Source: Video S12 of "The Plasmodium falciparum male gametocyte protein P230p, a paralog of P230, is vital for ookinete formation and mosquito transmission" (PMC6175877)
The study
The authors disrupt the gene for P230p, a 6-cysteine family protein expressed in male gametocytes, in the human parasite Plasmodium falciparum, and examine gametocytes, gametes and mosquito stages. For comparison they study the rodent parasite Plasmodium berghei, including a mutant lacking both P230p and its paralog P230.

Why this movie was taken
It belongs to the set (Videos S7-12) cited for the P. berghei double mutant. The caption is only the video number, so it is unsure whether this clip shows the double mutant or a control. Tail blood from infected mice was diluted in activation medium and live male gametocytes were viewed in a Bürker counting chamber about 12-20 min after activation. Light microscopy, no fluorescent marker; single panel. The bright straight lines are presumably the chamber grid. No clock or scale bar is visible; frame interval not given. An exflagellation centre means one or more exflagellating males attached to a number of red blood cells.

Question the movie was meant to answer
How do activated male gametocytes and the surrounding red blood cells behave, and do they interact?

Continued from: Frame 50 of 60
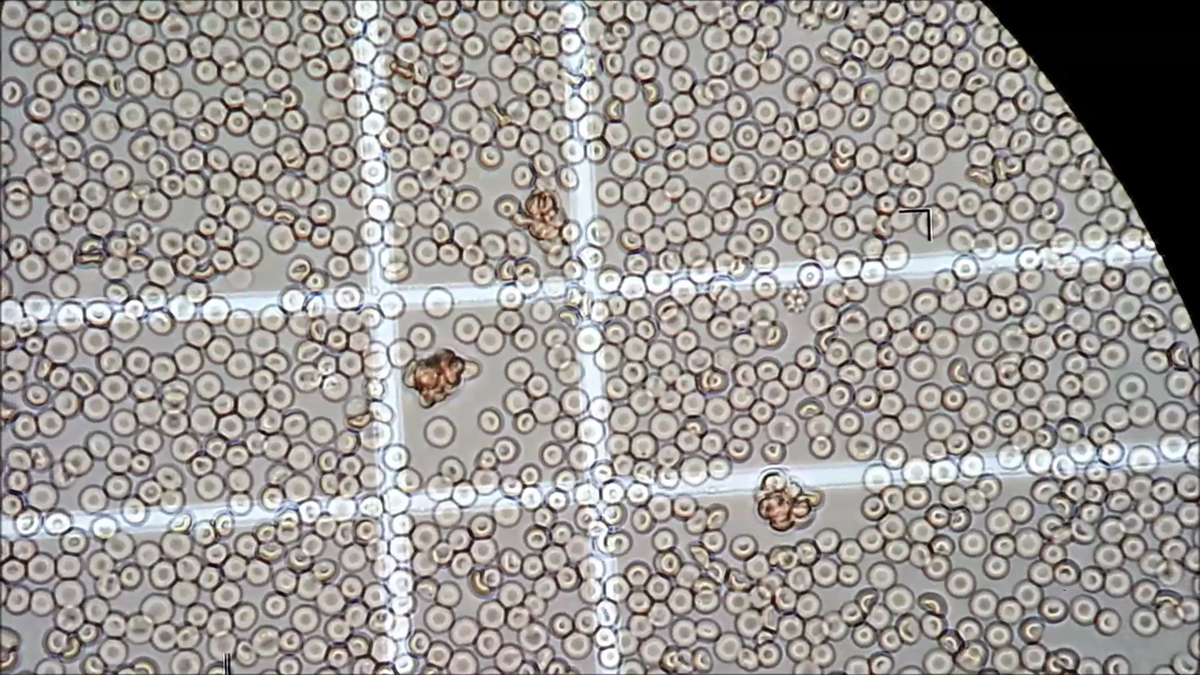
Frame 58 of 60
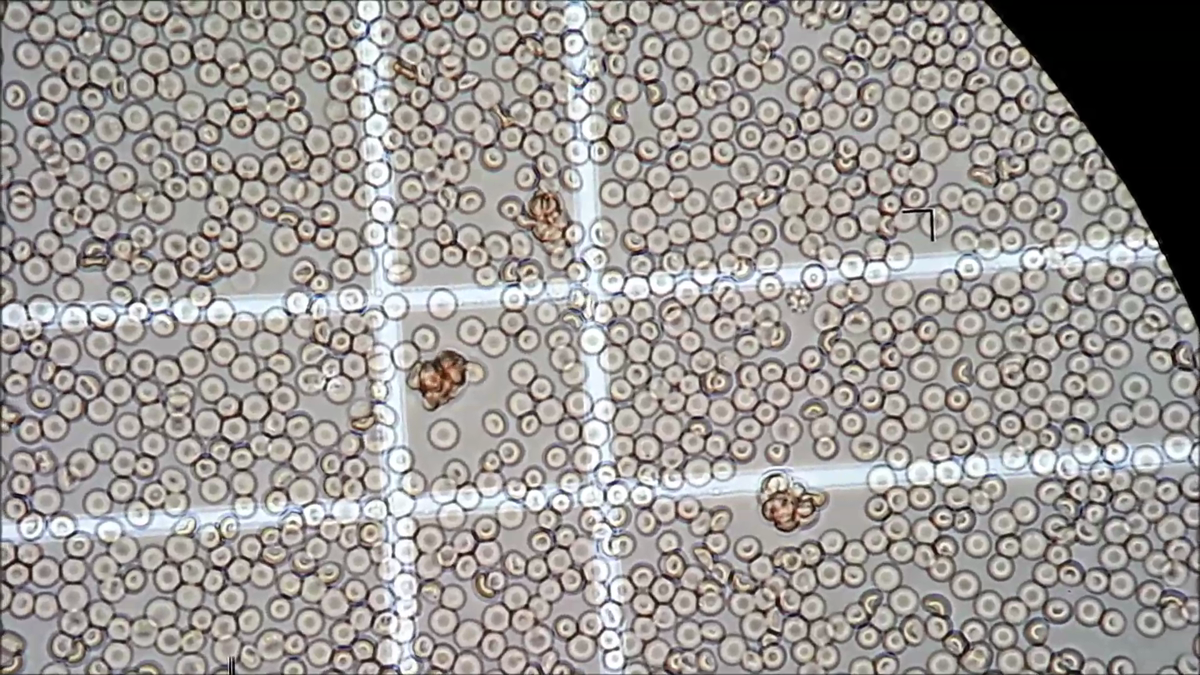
The projecting red cell of the central clump finishes turning face-on. Its once thin profile becomes a broad, pale, rounded disc with a faint central dimple, still attached at its base. So the elongated shape seen earlier was mainly a normal disc viewed edge-on, not a cell stretched by a pull. Behind it the core also shifts, and a notch becomes clearer between two lobes on the side facing the upper clump.

In the clump beside the lower grid line, the outer cells first stay displaced and then move part of the way back by the end of the interval. This is a small reversal, a few hundredths of a cell diameter, that the single cells around it do not share. The upper clump changes no more than plain monolayer. The lone red cell just below the central clump keeps its round form and moves only with the grid, so the reshaping probably comes from within. A back-and-forth shift favours active pulling over an aggregate that only tightens, but modestly, given its size.

Near the end of the clip, the same three clumps persist with no clear gain or loss of members. The movie therefore supports sustained red-cell contact, probably with live males, but does not show how the clumps formed, the gametes themselves or the parasite's genotype.

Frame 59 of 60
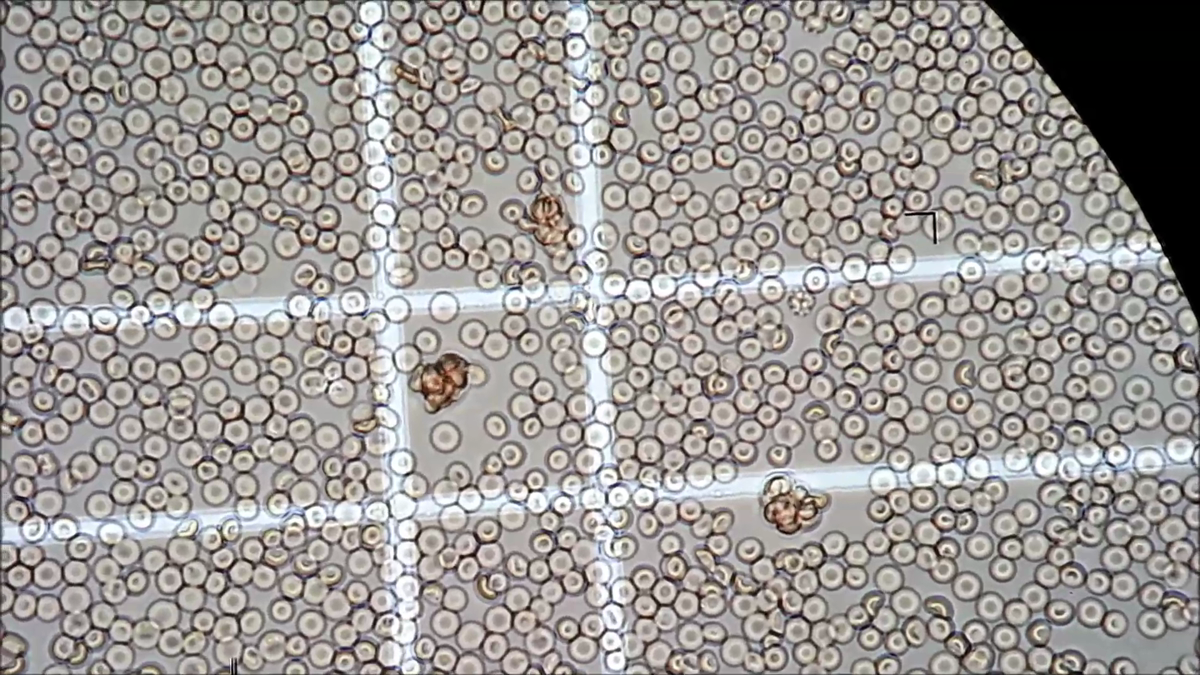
The red cells in all three clumps stay bound over this single-frame step, with almost no reshaping. In the central clump, the notch between the two core lobes and the pale, face-on projecting cell both persist, and the overlapping core cells differ only slightly. The clump by the lower grid line keeps its arrangement, and the upper one is unchanged. Tethered gametes could be flexing the central cells, but shifts this small could also reflect tilt or focus.

Away from the clumps, the red cells keep their neighbours, dimples and tilts, including cup-shaped and overlapping ones that a passing gamete would probably disturb. They share only the small drift of the grid, so no free gamete is evident. No cell clearly joins or leaves a clump. Contact is still being held without visible recruitment, and this step adds nothing about genotype.

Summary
Activated *P. berghei* males normally leave their host red cell and release motile gametes, which in wild type bind neighbouring red cells into exflagellation centres. From frame 1, about 12-20 minutes after activation, three red-cell clumps, each beside a depleted patch, already stand within a settled monolayer. They are probably such centres, formed before filming.

The cells of the two larger clumps then shift against one another without separating. In the central clump a projecting cell swings steadily until about frame 33, the core rearranges in a burst at frames 42-45, and the projecting cell then rolls from edge-on to face-on by frame 58. In the clump beside the lower grid line, the outer cells drop suddenly by about a tenth of a red-cell diameter at frames 26-28 and stay there. They slip a little further at frames 48-49 and partly return by frame 58. The upper clump changes early, by frame 9, and then hardly more than plain monolayer. Single red cells keep their neighbours and drift only with the grid, so the reshaping arises inside the clumps, probably from gametes pulling on flexible membranes. No red cell clearly joins or leaves, and no gamete is resolved.

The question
Partly. Red cells stay in three clumps from frame 1 to frame 59, and the two larger clumps rearrange well beyond anything in the surrounding monolayer (frames 20, 28, 45 and 58). The sudden, local moves support live males interacting with red cells through contacts that survive pulling. The males' behaviour is inferred, since neither gametes nor beating can be seen. The slower changes, such as the projecting cell's swing and roll, could be passive turning of a bound disc, and clear reversal is limited to a small partial return. Recruitment and first attachment are not shown, and agglutination with a live male trapped inside is not excluded. Genotype is unknown. *P. berghei* males lacking P230 alone still form exflagellation centres (PMC2851734). If this clip shows the double mutant, it suggests that red-cell binding can persist without both P230 and P230p; if control, it shows only normal behaviour.

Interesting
All three clumps border cleared patches that stay open throughout, with no cell drawn across them. Gametes may gather only red cells within reach, then stop when tethered. Confidence is low, because uneven settling could also leave gaps. Filming from activation, and comparing gap area with clump size, would test this.

The clumps differ in activity, and move at different times: the lower one jumps at frames 26-28, the central one at frames 42-45, and the upper one is nearly still after its early change. Two clumps in another clip of the same series (Video S7) reshape several times more per frame. These males may be at a later or less vigorous stage, or differ in number of active gametes or in load. Confidence is high that activity differs between clumps here, but low about why, and the comparison with Video S7 is weak because neither clip's frame interval or genotype is known. Timed high-speed imaging with a male-specific fluorescent reporter would help.

The central clump's projecting cell looks thin and elongated until about frame 45, then opens into an ordinary disc with a dimple by frame 58 while its edge stays attached. It was therefore probably seen edge-on, not stretched, and a single edge contact can hold a cell that is free to roll. Confidence is moderate. Whether that contact is a gamete or another red cell is unknown; three-dimensional imaging with membrane and gamete labels would show it, and optical tweezers could measure bond strength across genotypes.

